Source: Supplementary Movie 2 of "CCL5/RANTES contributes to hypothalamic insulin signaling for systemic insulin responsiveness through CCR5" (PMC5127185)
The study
The authors compare wild-type mice with mice lacking CCR5 or CCL5, and use hypothalamic tissue and primary cultured hypothalamic neurons to ask whether this chemokine pathway plays a part in the insulin response and in the handling of the glucose transporter GLUT4.

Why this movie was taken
It is one of three live recordings of GLUT4 in cultured neurons. Here the neurons come from CCR5 knockout (CCR5-/-) mice and are exposed to insulin; the companion movies show wild-type neurons with insulin or with CCL5. Neurons were given a plasmid for GLUT4 fused to GFP, so green shows where tagged GLUT4 is. There is one panel and one colour; the grey side bars are only framing. No clock or scale bar is printed, and the text provided does not give the frame interval, the insulin dose for this recording, or whether insulin is added before or during the movie.

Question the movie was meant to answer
Where is GLUT4-GFP in a neuron lacking CCR5, and what, if anything, does it do over time with insulin, in the cell body and in the neurites?

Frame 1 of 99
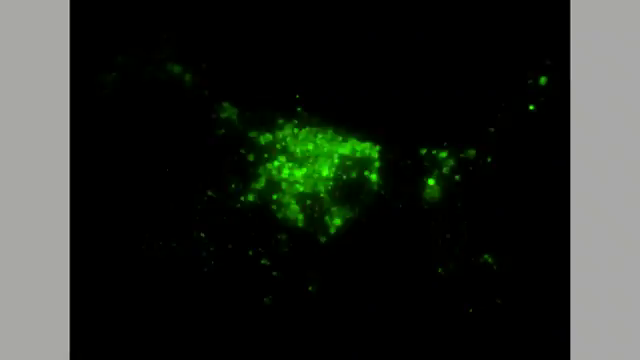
This neuron, which lacks CCR5, holds most of its GLUT4-GFP inside the cell body, packed into many vesicle-like spots and brighter clusters. GLUT4 is a membrane-spanning glucose transporter that works only at the cell surface. In fat and muscle, most of it is kept in endosomes, the trans-Golgi region and small storage vesicles until insulin, acting through IRS, PI3K and Akt, relieves the Rab GTPase brake (AS160/TBC1D4) and lets vesicles travel to the plasma membrane and fuse. Some neurons appear to use a similar route. The experiment asks whether that response still runs when CCL5 cannot signal through CCR5.

Here the transporter crowds one side of the soma and surrounds a dim area that is probably the nucleus, which membrane vesicles cannot enter. Spots line part of the soma edge, but no smooth, continuous rim marks the surface, so a mainly intracellular pool is the likeliest reading; GFP alone cannot separate fused transporter from vesicles docked just beneath the membrane. Scattered spots and small clusters beyond the soma probably sit in neurites, whose shafts are too faint to trace. Plasmid overexpression may also enlarge the perinuclear store. Because insulin timing is unknown, this may not be a resting state, and one frame cannot show whether the vesicles move.

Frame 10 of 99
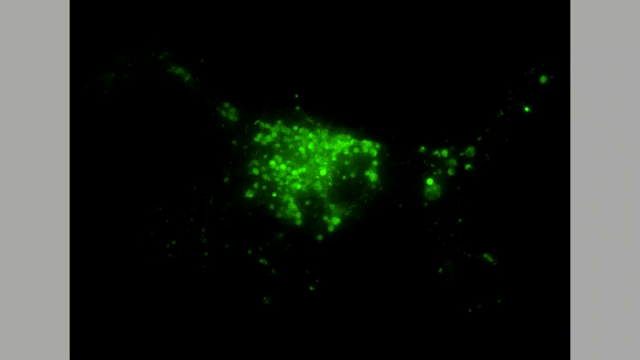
The neuron keeps most of its GLUT4-GFP in the same intracellular store: the soma's clusters stay in place, the probable nucleus stays dim, and no continuous surface rim appears. The store now resolves into separate round bodies, but much of this is the recording sharpening after its blocky start, so I would not read it as new vesicles forming. Many look large enough to be endosomes, lysosome-related bodies or groups of vesicles rather than single GLUT4 storage vesicles.

One compact carrier far from the soma stays nearly still, then shifts by about its own width toward the cell body at the end of the interval, while a larger neighbour barely moves. That difference argues against whole-cell drift and suggests a short motor-driven step, possibly by dynein on microtubules, though one step cannot establish sustained transport. Faint spots now line up between this region and the cluster nearer the soma, supporting the idea that they lie in a neurite. None of this shows fusion with the plasma membrane.

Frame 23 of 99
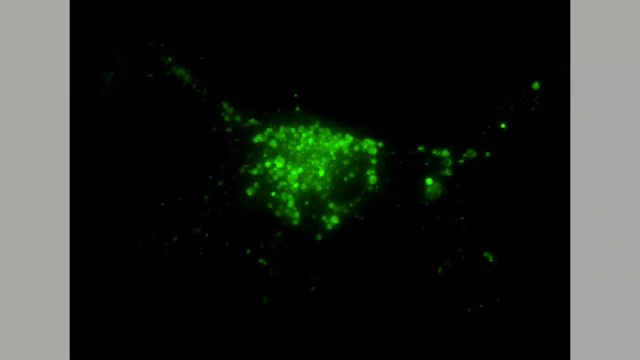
The neuron is transporting GLUT4-GFP carriers along a neurite toward the cell body. The compact distal carrier barely moves at first, then travels about five of its own widths inward in a quick run and stops. Its larger neighbour stays put during that run, then creeps the same way more slowly. This staggered timing strengthens the case for motor-driven transport over drift. Dynein is a good candidate if the process is an axon; in dendrites, mixed microtubule polarity would also allow kinesin. Inward movement fits endosomes or late endosomes returning material to the soma, and does not by itself indicate delivery to the surface.

On the opposite side, separate bodies now line the gap between the soma and the nearest neurite cluster, which could reflect traffic either way or a small focus change. The somatic store rearranges locally but neither empties nor gives way to a continuous surface rim. Organelle transport therefore persists without CCR5, though its dependence on insulin cannot be judged here.

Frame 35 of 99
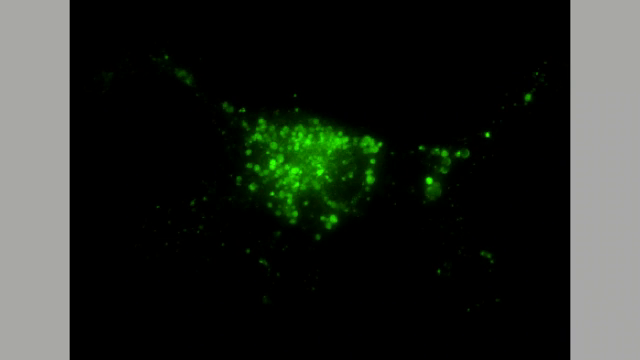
The neuron keeps moving GLUT4-GFP carriers toward the soma in bursts. The compact carrier steps inward by about three of its own widths early on, takes one more step of about a width, then mostly pauses with only small creeps. Its larger neighbour is nearly stationary until the very end, then jumps by almost two of its own widths in the same direction. Nearer the soma, a ring-like body drifts slowly inward. Such independent stops and starts are typical of endosomes whose motors engage, detach or meet tethers on microtubules, and the ring form suggests transporter in the limiting membrane of a large endosome or lysosome-related organelle.

In the soma, bodies along the side away from the nucleus rearrange and spread slightly, but the store does not empty. A dotted arc now outlines the dim region more clearly, strengthening its identity as the nucleus. The bodies beside it may therefore lie in a thin strip of cytoplasm between nucleus and plasma membrane, so their edge position is not evidence of surface delivery. No continuous surface rim emerges.

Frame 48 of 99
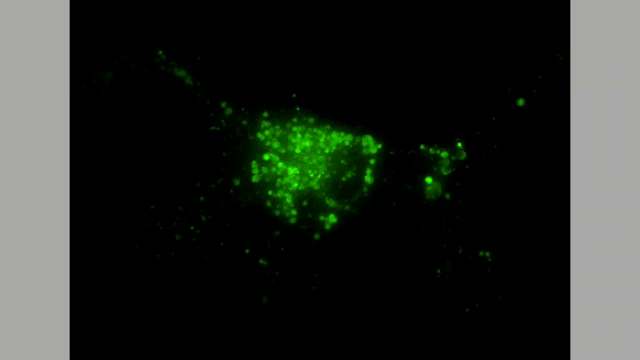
The neuron brings its compact neurite carrier to the organelle cluster nearer the soma. The carrier creeps at first, then advances in several inward steps and finishes beside the ring-like body. They could be docking, fusing or simply overlapping, but the carrier remains distinct, so no merger is shown. Its larger neighbour steps inward early, then parks. This is now sustained, net inward transport with pauses, which fits an endosomal return route.

In the soma, bodies on the side away from the nucleus draw inward, reversing the slight spread seen earlier, while one lags behind at the margin and those bordering the nucleus hardly move. Selective movement argues against drift of the whole cell. Dynein could be gathering organelles toward the microtubule-organizing region, though local retraction of the soma or a focus change could contribute. The store becomes slightly more compact, and no continuous surface rim appears. That gives no sign of net surface delivery, but it cannot show that CCR5 loss is the cause.

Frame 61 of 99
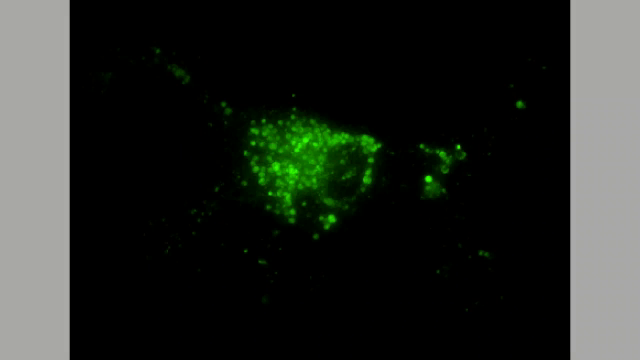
The neuron lets some of its somatic GLUT4-GFP bodies move out again on the side away from the nucleus. Most of this happens in the first half of the interval and near the base of the opposite neurite: bodies move into the margin and fill the notch between two groups, then largely hold. One body also appears well outside the main group, is seen next beside the bodies at that neurite base, and is no longer separate after that, so it was probably a carrier passing between soma and process. Bodies bordering the nucleus barely shift, and the lower part of the margin changes little, so the spread is small and local. The earlier gathering was therefore at least partly temporary, which weakens my suggestion of dynein collecting organelles at the microtubule-organizing region. Alternating kinesin and dynein activity is a plausible cause, as is flexing of the soma or a focus change. The bodies stay discrete and no continuous surface rim forms, so there is no sign of net insertion into the plasma membrane.

In the neurite, the compact carrier takes a last step inward of about its own width, then parks beside the ring-like body, still distinct, and its larger neighbour hardly creeps. Much fainter spots in the processes change position between frames, probably smaller, faster carriers whose direction I cannot follow.

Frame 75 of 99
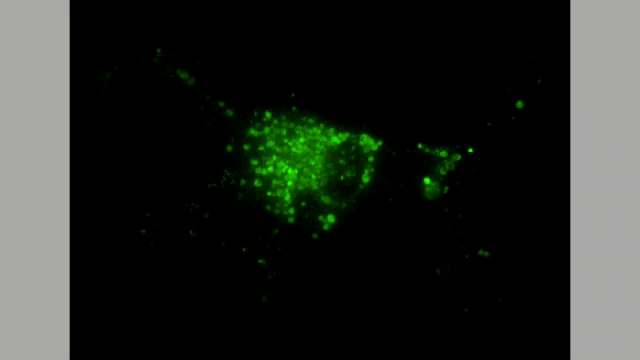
The neuron now runs GLUT4-GFP carriers in both directions. In the neurite, the compact carrier leaves the ring-like body and creeps back away from the soma by about three of its own widths, in the first two-thirds of the interval, then stops. The ring-like body shifts slightly inward as they part, so drift cannot explain the separation, and it loses its clear ring outline as it lines up with its neighbours, through deformation, tilt or overlap. The carrier leaves still compact and bright, so its earlier contact was overlap or temporary docking rather than full fusion, and its return to the soma was less committed than I suggested. Reversals are common when endosomes carry both kinesin and dynein. The larger neighbour stays parked.

On the soma's side away from the nucleus, one body appears several widths beyond the main group early on, close to where a similar body showed briefly in the last interval. It then stays nearly still before shifting by about its own width along the margin. It arrives between two images, so it could have come from the soma or from the neurite base, or risen into focus; it probably sits in thin peripheral cytoplasm, since a faint haze extends that far. Elsewhere in the soma, bodies rearrange and the centre looks hazier, which focus could explain. The discrete store persists without a surface rim, so no net surface delivery is visible.

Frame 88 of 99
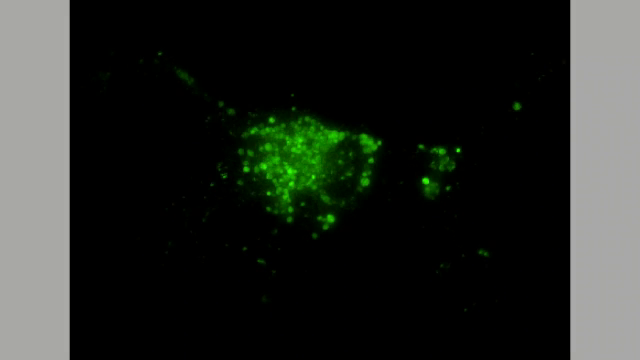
The neuron sends its compact GLUT4-GFP carrier back toward the soma, reversing the retreat of the last interval. The carrier first pauses, then moves inward by a few of its own widths, mostly in the second half, and returns to the edge of the organelle cluster. Its larger neighbour only creeps inward. This back-and-forth fits an endosome whose opposing motors alternate, more than a one-way delivery route.

At the soma margin away from the nucleus, the isolated outlying body first slides along the edge, then appears to rejoin the main group near the end, so its outward excursion was probably temporary too. Faint, small spots keep changing position in the region beyond, consistent with fast carriers in fine processes, though their direction remains unclear.

The spots within the dim area probably lie above or below the nucleus. The somatic store stays full and punctate, without a continuous surface rim: GLUT4-GFP organelles are still moving without CCR5, but there is no visible net shift to the surface.

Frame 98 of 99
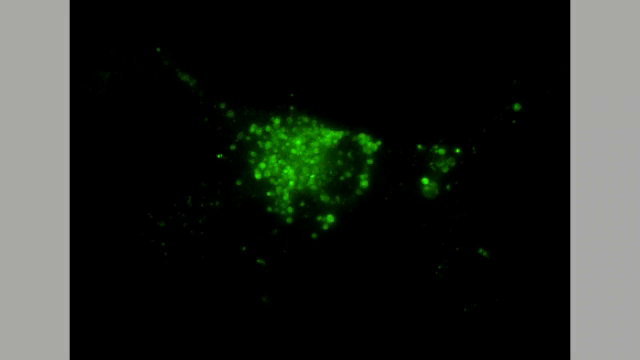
The neuron draws part of its somatic GLUT4-GFP store inward again. On the side away from the nucleus, bodies pack closer together, most quickly early in the interval and then more slowly, while several remain scattered outside and those bordering the nucleus hardly move. This repeats the earlier gathering and spreading, so it fits reversible organelle transport or small soma movements better than progressive export.

The compact neurite carrier and its larger neighbour both stay parked, so the carrier's inward run has ended at the organelle cluster. Just outside the soma, small bright spots appear late and shift position; they may be fast carriers in a fine process, but I cannot link them confidently between frames.

The store ends punctate and packed with bodies, though about a quarter dimmer than near the start. The nearest neurite cluster has dimmed by the same fraction, so bleaching is the likeliest cause, rather than the soma exporting its transporter. No continuous surface rim has formed. Loss of CCR5 has not stopped organelle traffic, and no net surface delivery is visible. Whether CCR5 loss blunts insulin's effect requires the wild-type comparison, known insulin timing and a surface-specific GLUT4 assay.

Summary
Neurons can hold GLUT4 in internal membranes; in fat and muscle, insulin signalling through PI3K and Akt releases such a store to the cell surface. This CCR5-lacking neuron keeps most GLUT4-GFP in discrete, round bodies in the soma, beside and around a dim region that is probably the nucleus, from frame 1 to frame 98. No clock is given, so frame numbers are the only times; each image is repeated two or three times, leaving about 40 distinct time points.

In one neurite, a compact carrier runs toward the soma in bursts (frames 10–50), parks at an organelle cluster, backs away (61–70), then returns (78–90) and parks. Its larger neighbour moves inward less and at different moments. Such stop-and-go motion with reversals fits endosomes driven by opposing motors along microtubules; purified dynein and kinesin on one vesicle can produce runs, pauses and reversals (PMC10662051).

On the soma's side away from the nucleus, some marginal bodies gather by frame 48, partly spread by 65 and gather again by 98, while those bordering the nucleus move less. The store neither empties nor forms a continuous surface rim. It dims by about a quarter, as does a neurite cluster, which points to bleaching.

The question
The movie answers partly. It shows where GLUT4-GFP is: mainly in intracellular bodies of the soma, with fewer in probable neurites (frames 1, 23, 48, 75 and 98). It also shows that these bodies move without CCR5, most clearly in the neurite at frames 23, 48 and 75. No net shift to the surface is visible, since the soma keeps the same punctate pattern at frames 23 and 98, apart from the shared dimming.

It cannot show that CCR5 loss causes this. The companion wild-type insulin movie also stays punctate without an obvious rim, so this appearance alone does not separate the genotypes. Insulin timing is unknown, only one cell is seen, and GFP cannot distinguish inserted transporter from vesicles beneath the membrane. Small or already completed insertion could be missed.

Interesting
First, the compact carrier reverses beside a ring-like body (frames 48–98). It may carry opposing motors, or make brief contact with another endosome. I am confident of the reversal, unsure of its cause. Dual-colour imaging with Rab5 or Rab7, a microtubule marker and dynein or kinesin inhibition would test it.

Second, many bodies are large and some look ring-like (clearest in the neurite at frames 35–60; that ring is lost by 70). GLUT4-GFP may sit in the limiting membrane of late endosomes or lysosomes, perhaps through overexpression, rather than in insulin-responsive storage vesicles. Confidence is moderate. LAMP1, IRAP and sortilin co-labelling, with endogenous GLUT4 staining, would tell.

Third, marginal somatic bodies away from the nucleus gather and spread reversibly (frames 35–98), and single bodies appear beyond the main group near a neurite base (53 and 65–85). The swings are small, involve only part of the margin and ride on a slow shift shared by much of the field. These bodies could be less tethered, or that part of the soma could flex. I am moderately sure of the swings, not of their mechanism. A membrane marker, z-stacks and nocodazole could separate transport, soma movement and focus.

